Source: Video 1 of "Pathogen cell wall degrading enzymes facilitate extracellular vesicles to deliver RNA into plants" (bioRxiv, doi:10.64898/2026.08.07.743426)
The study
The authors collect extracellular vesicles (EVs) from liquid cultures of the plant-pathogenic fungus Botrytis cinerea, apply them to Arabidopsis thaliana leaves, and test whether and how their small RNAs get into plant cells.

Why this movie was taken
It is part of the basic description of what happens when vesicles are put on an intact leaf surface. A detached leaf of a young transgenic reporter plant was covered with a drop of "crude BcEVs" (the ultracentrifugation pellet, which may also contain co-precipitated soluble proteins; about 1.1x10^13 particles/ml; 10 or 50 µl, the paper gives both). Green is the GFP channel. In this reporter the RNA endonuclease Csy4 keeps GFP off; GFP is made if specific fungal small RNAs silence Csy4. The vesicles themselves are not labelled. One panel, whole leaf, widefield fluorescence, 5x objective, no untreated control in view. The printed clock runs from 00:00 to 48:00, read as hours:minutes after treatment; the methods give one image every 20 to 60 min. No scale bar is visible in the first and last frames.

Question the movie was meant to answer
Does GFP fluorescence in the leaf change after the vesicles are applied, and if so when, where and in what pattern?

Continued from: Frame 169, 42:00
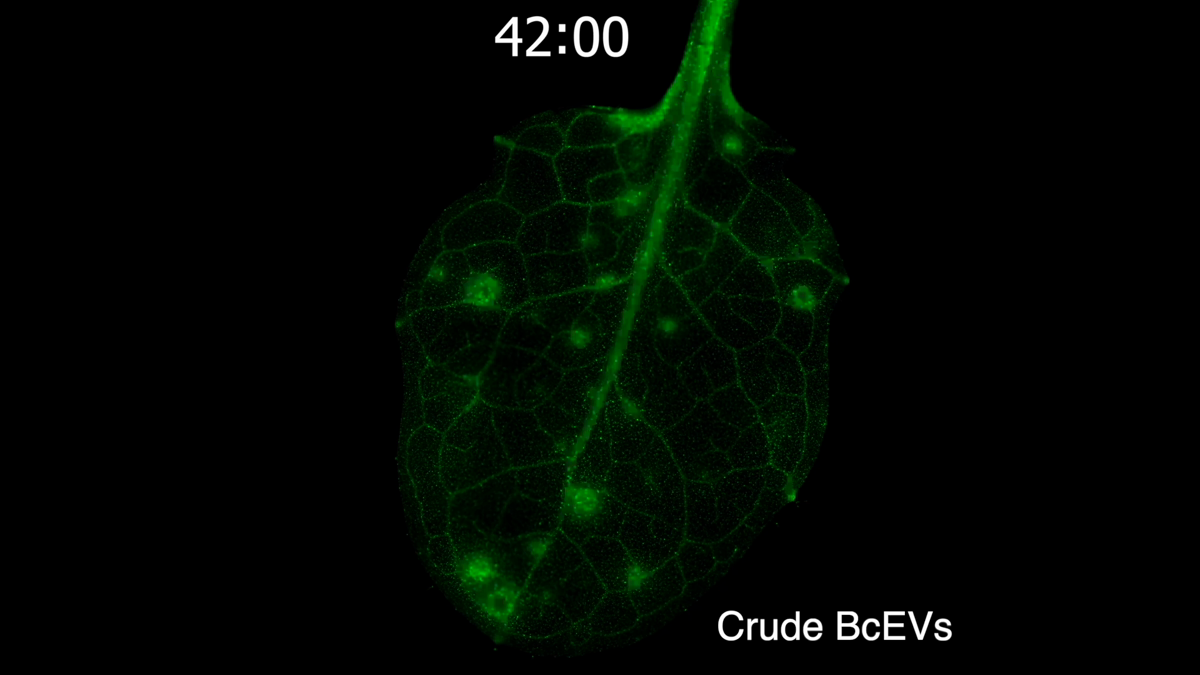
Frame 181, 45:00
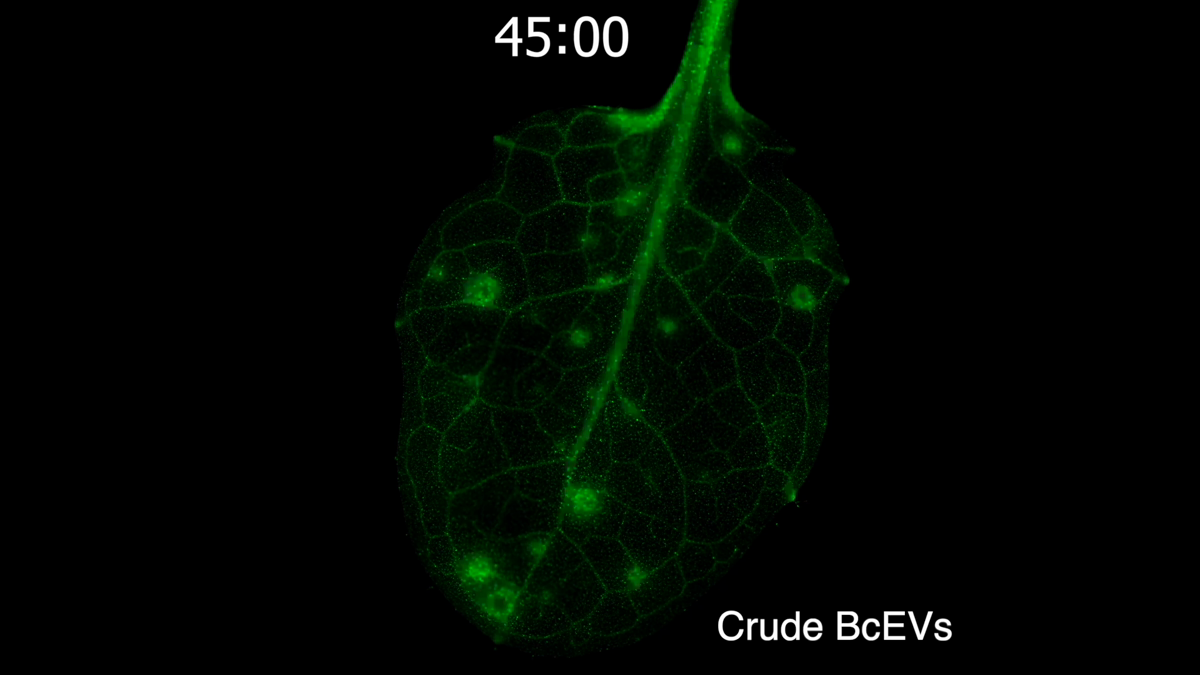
The leaf is approaching a plateau, with only small changes over these three hours. The groups of cells near the tip, in the opposite half-blade and beside the petiole keep their places and brightness, while the island beside the lower midrib and the weak patch in the basal mesh still gain slightly. Losses continue slowly around the vein junction, in the distal blade and at the tooth tips. No convincing new island appears, and the tissue between islands stays dim.

If the signal is GFP, this near-stability does not require silencing to be continuing. GFP is generally long-lived in plant cells, so strong islands could stay bright for hours after Csy4 starts to return.

The marginal-tooth ring survives, but its dim centre looks smaller and less distinct. That could be a slight focus shift or modest GFP gain in central cells, and the island as a whole does not brighten, so it says little about whether those cells can respond.

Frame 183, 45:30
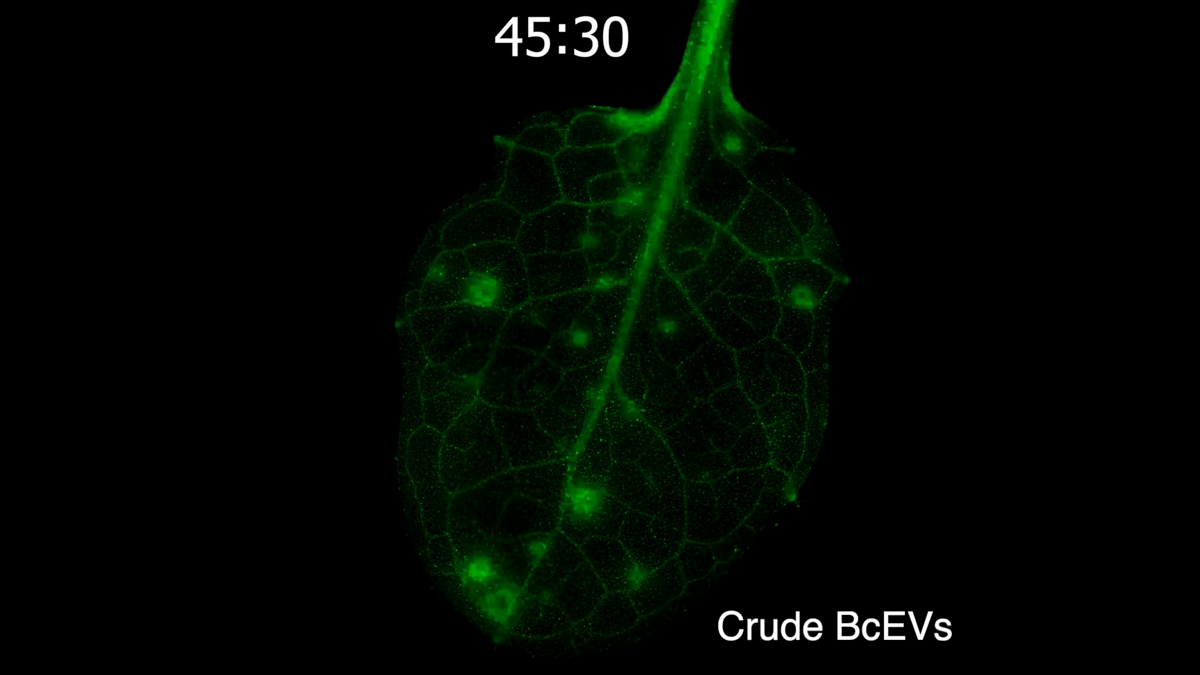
The leaf remains near its plateau, with no convincing biological change in these 30 minutes. Every responding island, from beside the petiole to near the tip, keeps its place, no new group of cells switches on, and the tissue between them stays dim. Cells holding a stable pool of GFP would look this still whether or not Csy4 is still being silenced.

Small differences arrive together in one step across the leaf: strong islands read slightly higher, while weak ones, the midrib and the tooth tips read slightly lower. Puncta along the midrib smooth out and the ring in the opposite half-blade partly fills in. As at 15:30 and 30:00, image processing explains this better than a half-hour shift in GFP.

The marginal-tooth ring shows a distinct dark centre again, so a lasting local difference there remains plausible. Whether those central cells never responded, were injured, or simply lie out of focus cannot be told from this channel.

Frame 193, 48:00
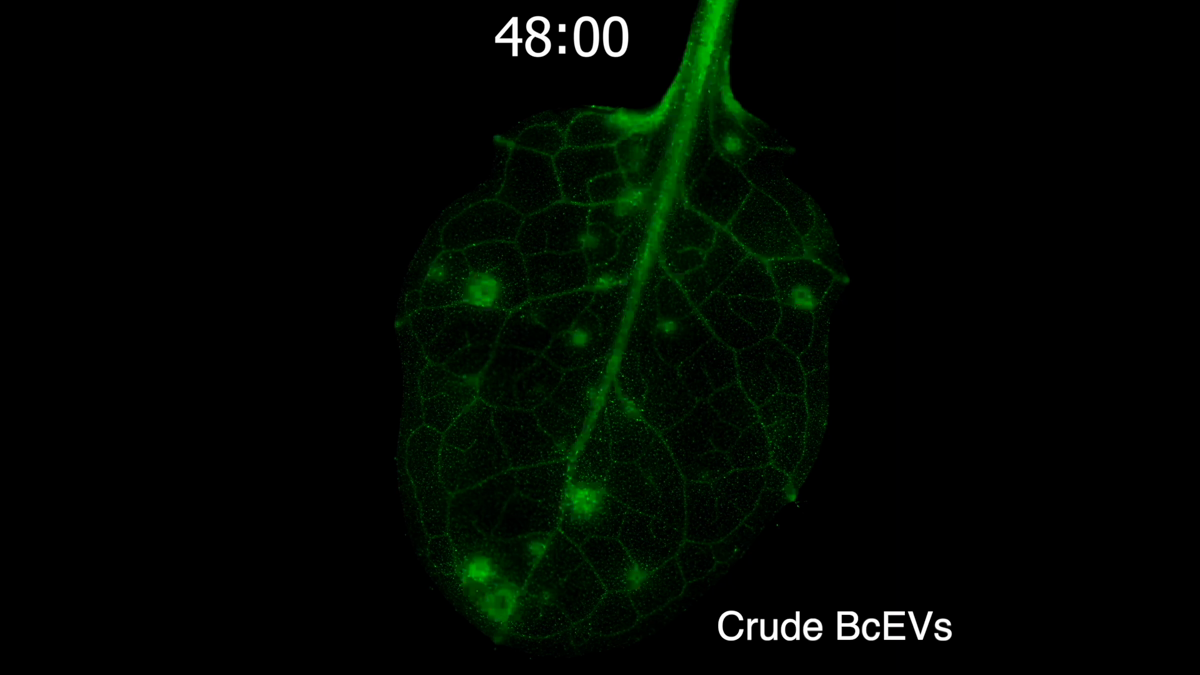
The leaf ends the movie on a plateau, with no visible biological change over these last two and a half hours. Every responding island keeps its place and extent, no new group of cells switches on, and the tissue between them stays dim. The ring in the opposite half-blade regains a slightly dimmer centre, so its filling at 45:30 was again transient.

Over 48 hours, scattered groups of cells began to brighten after about eight to ten hours. Islands in the tooth and beside the petiole peaked between about 30 and 36 hours, whereas those near the tip and beside the lower midrib, and the basal blade margin, kept gaining to about 45 hours. Weak areas and tooth tips rose and then faded. That lag and persistence fit GFP accumulating after local loss of Csy4. The lack of a travelling front suggests that entry or susceptibility was local, with any movement of RNA between cells short-ranged. Without an untreated leaf, this movie cannot exclude leaky reporter expression or stress autofluorescence, or separate vesicle cargo from co-precipitated proteins as the cause.

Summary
In this reporter, Csy4 keeps GFP off, and plant cells make GFP only if specific fungal small RNAs silence Csy4. At 00:00 the leaf shows only a low background in its veins, tooth tips and puncta. No group of cells clearly brightens in the first six hours. Faint islands gain from about eight to ten hours, while the diffuse glow between veins falls by about two fifths by 20:00. By 17:00 many separate islands are present in the blade, near the tip, along the midrib and at the base. By 29:40 several have bright cores or rings. The islands neither fuse nor advance, so any RNA movement between cells probably stays local. Islands in the tooth and beside the petiole peak at about 30 to 36 hours. Those near the tip and beside the lower midrib, and the basal blade margin and petiole, gain until about 45 hours. A weak late patch starts in the basal blade near 36:00, while the glow at one vein junction and the tooth tips fades. The delay fits Csy4 decay followed by GFP build-up, and the persistence fits stable GFP. The blade grows or flattens by about 6 percent in area and does not collapse.

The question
Yes, fluorescence changes after treatment, first faintly at about eight to ten hours, clearly by 17:00, then steadily to about 30 to 45 hours depending on the island. It rises in scattered islands, at some tooth tips and around the petiole junction, not uniformly or as a wave along veins. The 00:00, 17:00 and 29:40 frames show the rise and concentration; 42:00 and 48:00 show late gains, losses and plateau. Abrupt leaf-wide steps at 15:30, 30:00 and 45:30 are probably image processing, so rates near them are unreliable. The movie answers when, where and in what pattern at tissue scale, but the cause only partly. In infection work with a reporter of this kind, GFP rose clearly after 24 hours, and infected plants without the reporter gave no signal (PMC10766185), but that does not control for this crude preparation. Without untreated and non-silencing controls, stress autofluorescence or leaky GFP remains possible. The vesicles are unlabelled, so neither vesicle entry nor RNA delivery is shown directly.

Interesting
1. Islands are spaced apart, and several have dim centres (29:40 to 48:00). They could surround trichome bases, where fluid collects or cargo enters. Confidence is low to moderate, because trichomes are not resolved. Test: register brightfield or confocal images to the islands, and treat a trichomeless *gl1* reporter line.

2. Islands concentrate in two ways. Beside the lower midrib and in the opposite half-blade, the centre about doubles or more from 17:00 to 48:00 while the edge stays put. Left of the mid-midrib, the edge really fades and the width at half height falls by about 40 percent. Peripheral cells may receive less RNA and regain Csy4 sooner. I am fairly confident of the pattern, as overall sharpness barely changes, but not of the cause. Test: take confocal stacks and measure Csy4 and GFP transcripts in cores and edges.

3. Several tooth tips, probably hydathodes, also brighten, roughly 1.5- to twofold between 11:00 and the twenties, and some then fade, while the petiole and blade-base margins keep their gain. In the companion movie of crude vesicles on a hydathode, the treated tooth also about doubles by 19 hours and then partly fades; a bead of fluid at its tip glows more as it shrinks, so residue may add light. Entry at hydathodes, wounding at the cut end or pooled liquid could each contribute. Confidence in the gains is moderate to high, in their cause low. Test: compare attached and detached leaves, mock treatment, and wild-type leaves given vesicles, with spectral imaging.

